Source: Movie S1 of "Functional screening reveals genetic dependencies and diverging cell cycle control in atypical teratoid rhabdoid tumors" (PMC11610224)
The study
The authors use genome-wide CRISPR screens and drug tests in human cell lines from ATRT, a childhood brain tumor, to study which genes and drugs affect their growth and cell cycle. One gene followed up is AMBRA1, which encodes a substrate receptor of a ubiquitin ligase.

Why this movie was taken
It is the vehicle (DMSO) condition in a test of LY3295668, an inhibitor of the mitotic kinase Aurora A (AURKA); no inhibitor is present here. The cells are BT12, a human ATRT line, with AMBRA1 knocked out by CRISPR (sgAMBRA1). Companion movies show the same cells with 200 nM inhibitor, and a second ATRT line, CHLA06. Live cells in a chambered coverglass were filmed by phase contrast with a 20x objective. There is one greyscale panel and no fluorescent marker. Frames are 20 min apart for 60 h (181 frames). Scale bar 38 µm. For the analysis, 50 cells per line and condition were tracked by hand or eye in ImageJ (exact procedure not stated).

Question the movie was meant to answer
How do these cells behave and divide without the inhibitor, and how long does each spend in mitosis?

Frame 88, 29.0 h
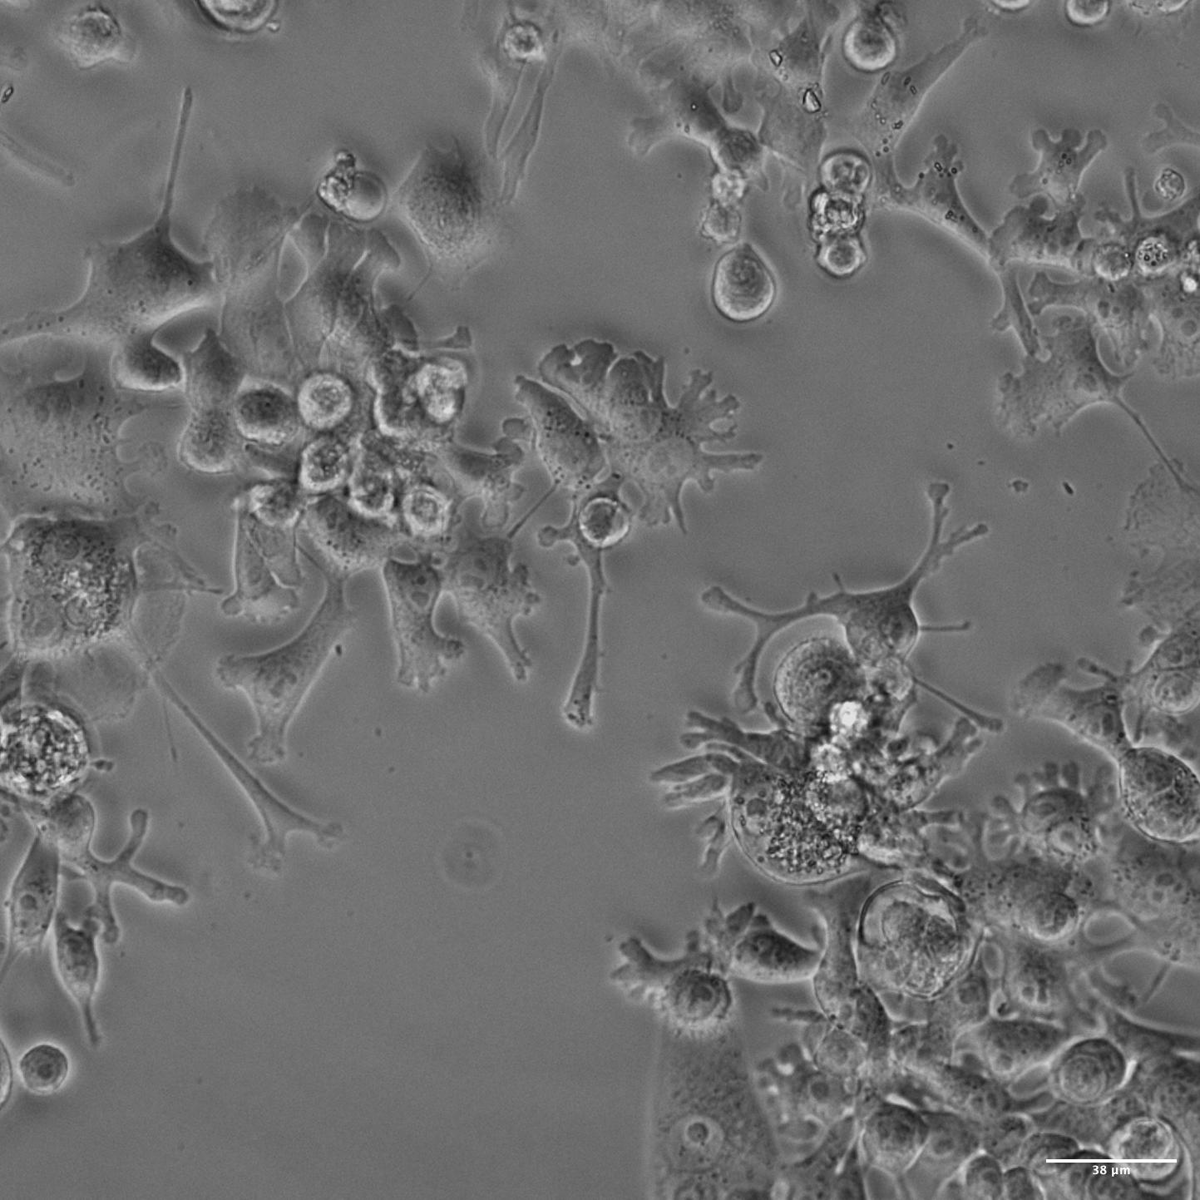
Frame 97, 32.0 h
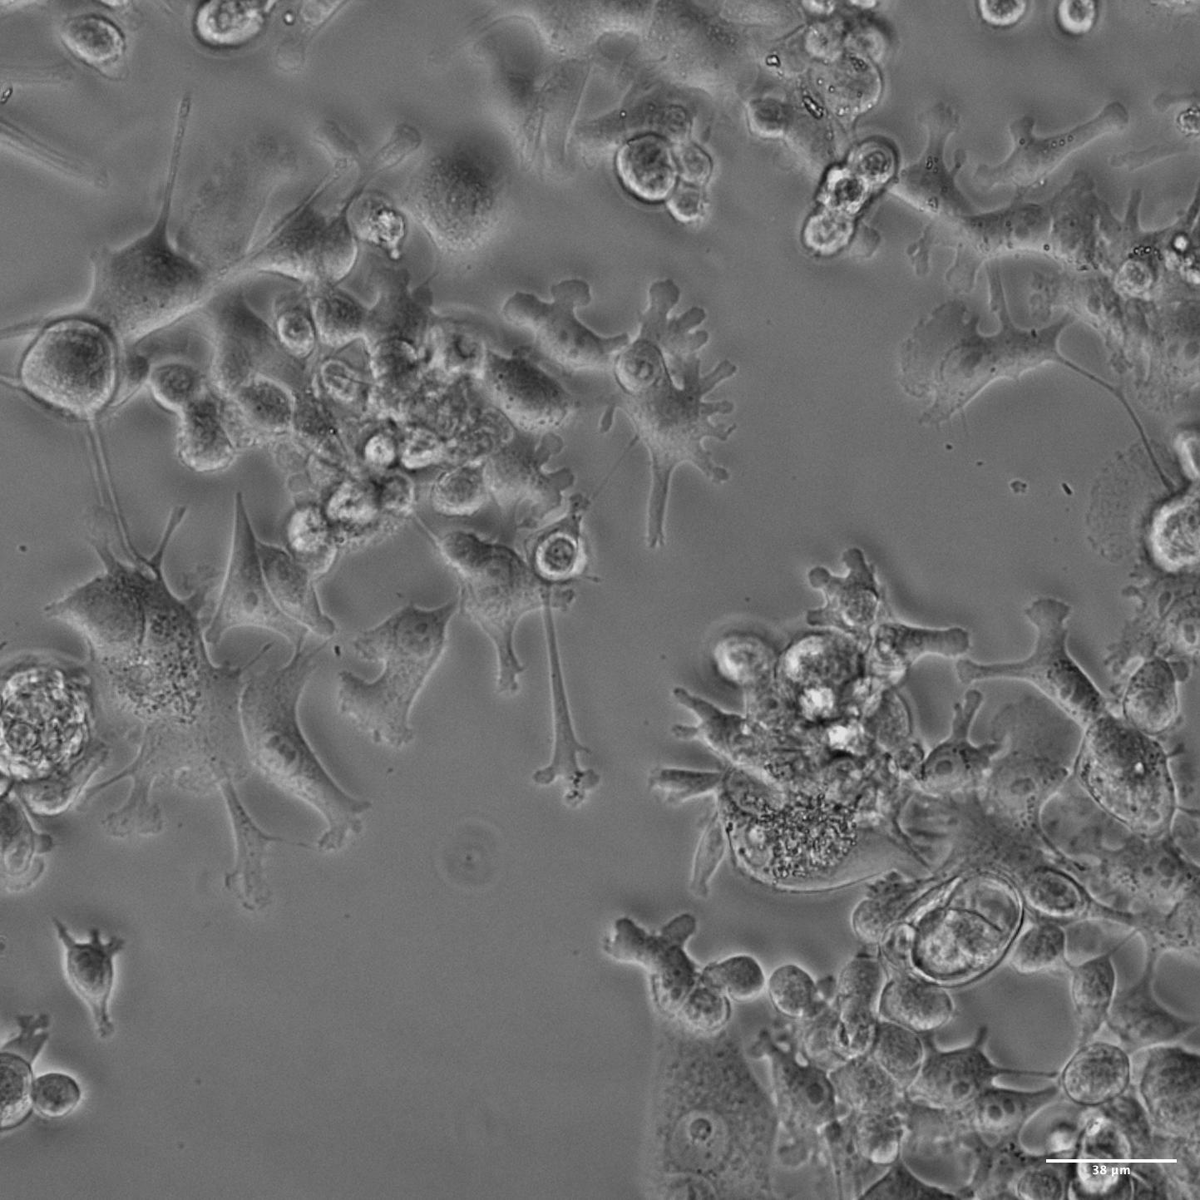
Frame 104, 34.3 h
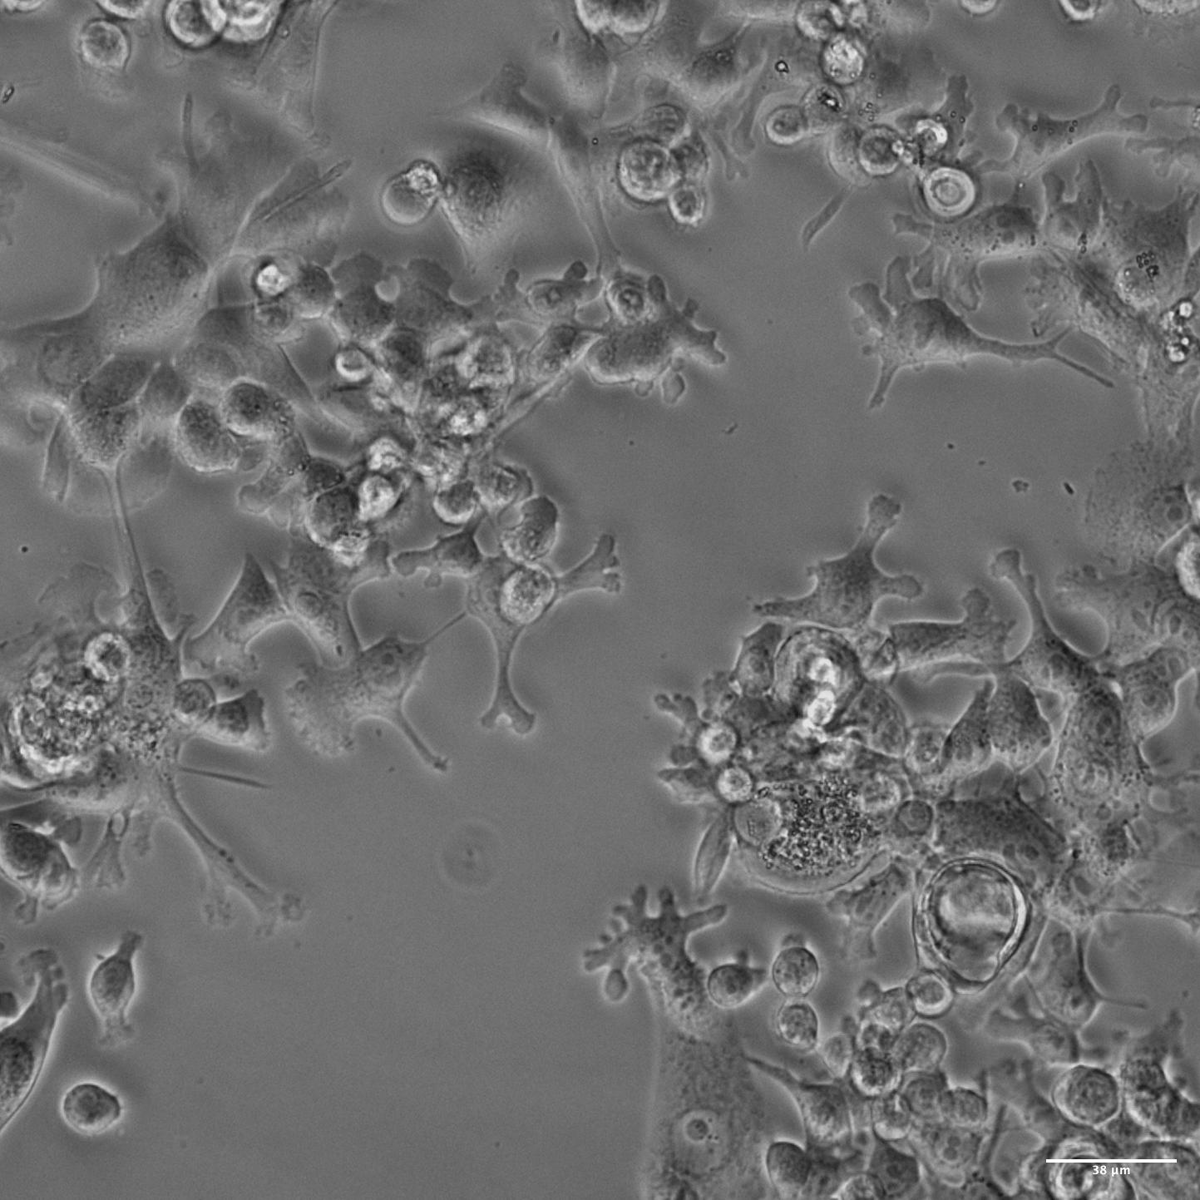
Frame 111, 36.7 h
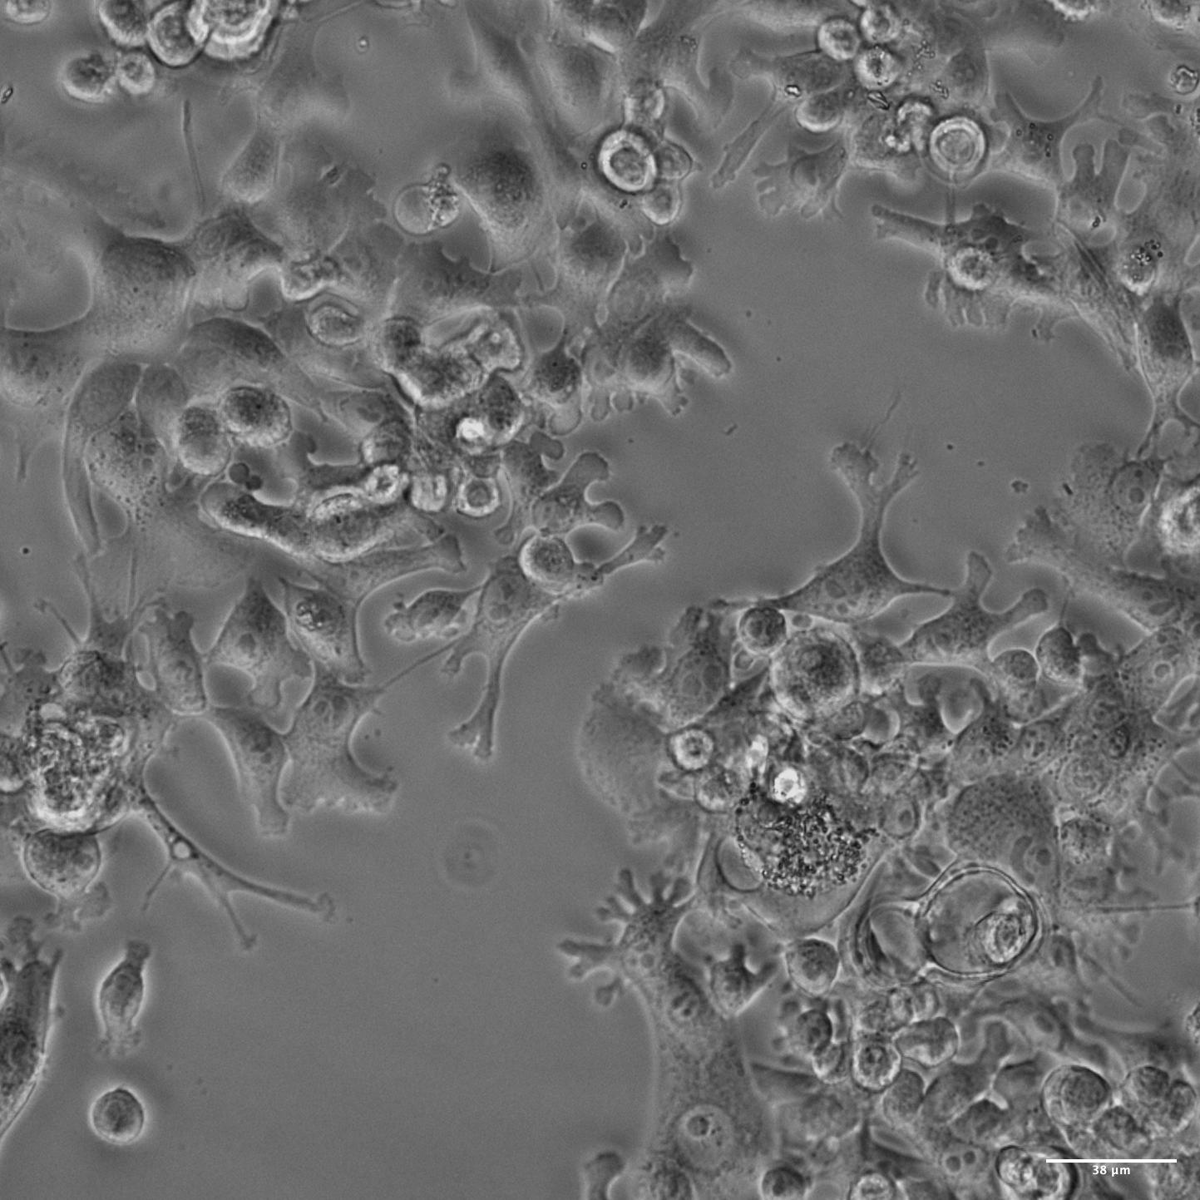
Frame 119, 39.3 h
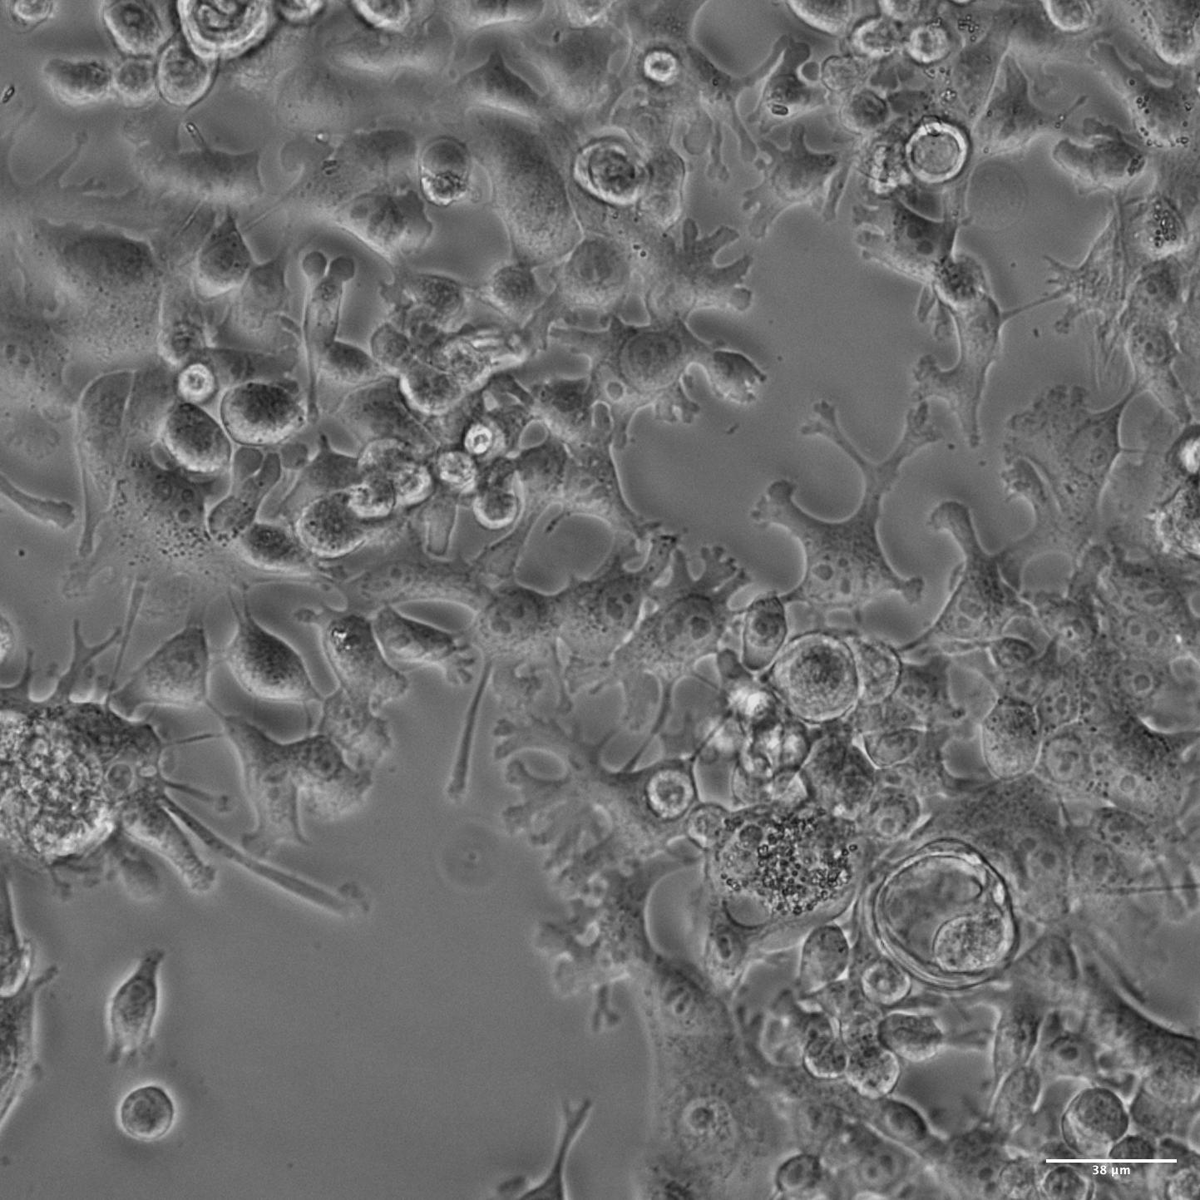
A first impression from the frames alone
Cell-in-cell-like or ringed compartments arise at several separate sites in one vehicle field. Seen: at least four separated sites show a round body within a clear ring or chamber, several lasting many hours. The notes follow them singly, but together they are common in this small field. Known: entosis is favoured by weak matrix attachment, contractility differences and nutrient stress. Inference: a high cell-in-cell or vacuolation rate may be a property of BT12, of AMBRA1 loss or of crowding. It could also confound Aurora A readouts by mimicking mitotic rounding or polyploidy.

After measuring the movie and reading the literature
Tumour cells sit inside clear ringed chambers
In a drug-free film of a childhood brain tumour cell line, round bodies lie inside clear ringed chambers at five places; at one of the five it looks convincingly like a cell enclosed in a living giant neighbour, a type of event already known in other cancers.

Tumour cells sometimes push into, or are taken up by, their neighbours. The first reader saw ringed chambers in this vehicle film of BT12 ATRT cells and asked whether they are cell-in-cell structures. The deciding tests, a two-colour or membrane marker, a z-stack and a control-genotype film, are not available. What can be said is that the rings are real at 5 of 5 sites, last about 9 to 32 hours, and are not focus faults. Enclosure of one cell in another is convincing at 1 of 5 and likely at 1 more.

The convincing case is a flat giant cell at the lower edge. A rounding body appears at its margin near 45 h, becomes a sharp sphere against the host nucleus, and then a bright clear space opens round it. The traced compartment grows from 167-197 um2 in frames 146-152 to about 400 um2 by frame 165, then stops growing; the trace fails near the end. The inner cell stays near 14 um by eye, and the separately visible host nucleus is displaced. Enclosure with vacuole swelling fits better than overlap. At the upper centre, neighbours press into a large round cell before a ring forms that later holds two bodies. The lower-right and top-edge rings hold several bodies, some bright and shrunken, so uptake of dead cells is possible.

The lower-colony chamber differs. It swells and shrinks repeatedly, between roughly 760 and 1950 um2 by hand-fitted ellipse, with a granular body often joined to its wall. It is as likely a single-cell vacuole as cell-in-cell.

The broader inferences do worse. Sampled frames of the companion films gave a clear chamber in 0 of 3, but the drug-treated BT12 field is much sparser and CHLA06 grows as rounded clusters. All four films are AMBRA1 knockouts, so a role for AMBRA1 cannot be tested, and crowding is confounded with drug. No rate per cell was obtained. Confounding of the Aurora A readout is unlikely: the paper plots BT12 sgAMBRA1 mitoses near 1 h, far shorter than the rings.

The paper's searched text, Fig. 8 and searched supplements do not mention these structures. Entosis in untreated adherent cancer lines is established, including mitosis as trigger and host multinucleation (PMC5505699). I found no report in ATRT or linked to AMBRA1, at abstract level. I call this a new case of a known kind: entosis-like enclosure in one ATRT field, unproven without markers. The deciding experiment is mixed red and green BT12, control and knockout, at matched densities, imaged by confocal with and without ROCK inhibitor.

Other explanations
1. Single-cell giant vacuole or cyst, the 'body' being the host's own nucleus and cytoplasm pushed aside. About 40% at A, where the granular body is often broadly joined to the wall; about 10% at C, where the host nucleus is separately visible.
2. Multicellular hollow cyst, a thin sheet round a lumen. About 20% at A; not excluded at D and E.
3. Overlap (cell above or below another) with defocus halo. About 10% at C: the irregular, growing gap speaks against it, but no z-stack excludes it. About 20-25% at E. The outer concentric fringes at A, D and E are partly optical.
4. Mitotic rounding. Does not fit the five: rings last about 9 to 32 h, against a plotted M phase near 1 h for BT12 sgAMBRA1 in DMSO.
5. Phagocytosis of dead cells. Possible at D and E (bright shrunken bodies); C's inner cell keeps live-looking texture.
6. AMBRA1 effect: cannot tell, no sgControl movie.
7. Crowding: sites appear as the field fills, and the sparse BT12 inhibitor field has no clear case, but drug and density are confounded.

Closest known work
Nearest opened: PMC5505699 (passages read). Mitotic entosis in adherent cells, constitutive in MCF7 and HCT116, by long timelapse, with inner-cell death and host multinucleation. Same: untreated adherent cancer cells, apparent enclosure in an adherent host. Differs: epithelial lines with markers; here ATRT, no markers, and mitosis as trigger not shown. Left as new: only the cell type, plus the unproven cyclic chamber at A.
PMC10858565 (passages read): live imaging of brain tumour cultures with unusual 'non-mitotic proliferation'; cites entosis; no match to these chambers in the passages read.
Not opened, search listing only: PMC5624876, stages of entosis in adherent A431 and MCF7; PMC10907354, review naming crescent host nucleus and large entotic vacuole; PMC9816111, entosis-like process in Pals1 mutant brain.
Searches on entosis with ATRT (27), AMBRA1 (28) and paediatric brain tumours (39) listed no such report; they cover only titles and abstracts of open papers.

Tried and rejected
Rejected: focus or duplicate-frame artefact; mitotic rounding as the general cause (a check against the ring durations); the rounded giant cell in the lower colony as a site; a CHLA06 DMSO ringed cell. Not achieved: automatic tracing of A (hand ellipses instead); reliable tracing of C after 169; tracing of C's inner body; blind per-cell rates across movies. The proposed confounding of the Aurora A readout is not supported, but which 50 cells the authors scored is unknown.

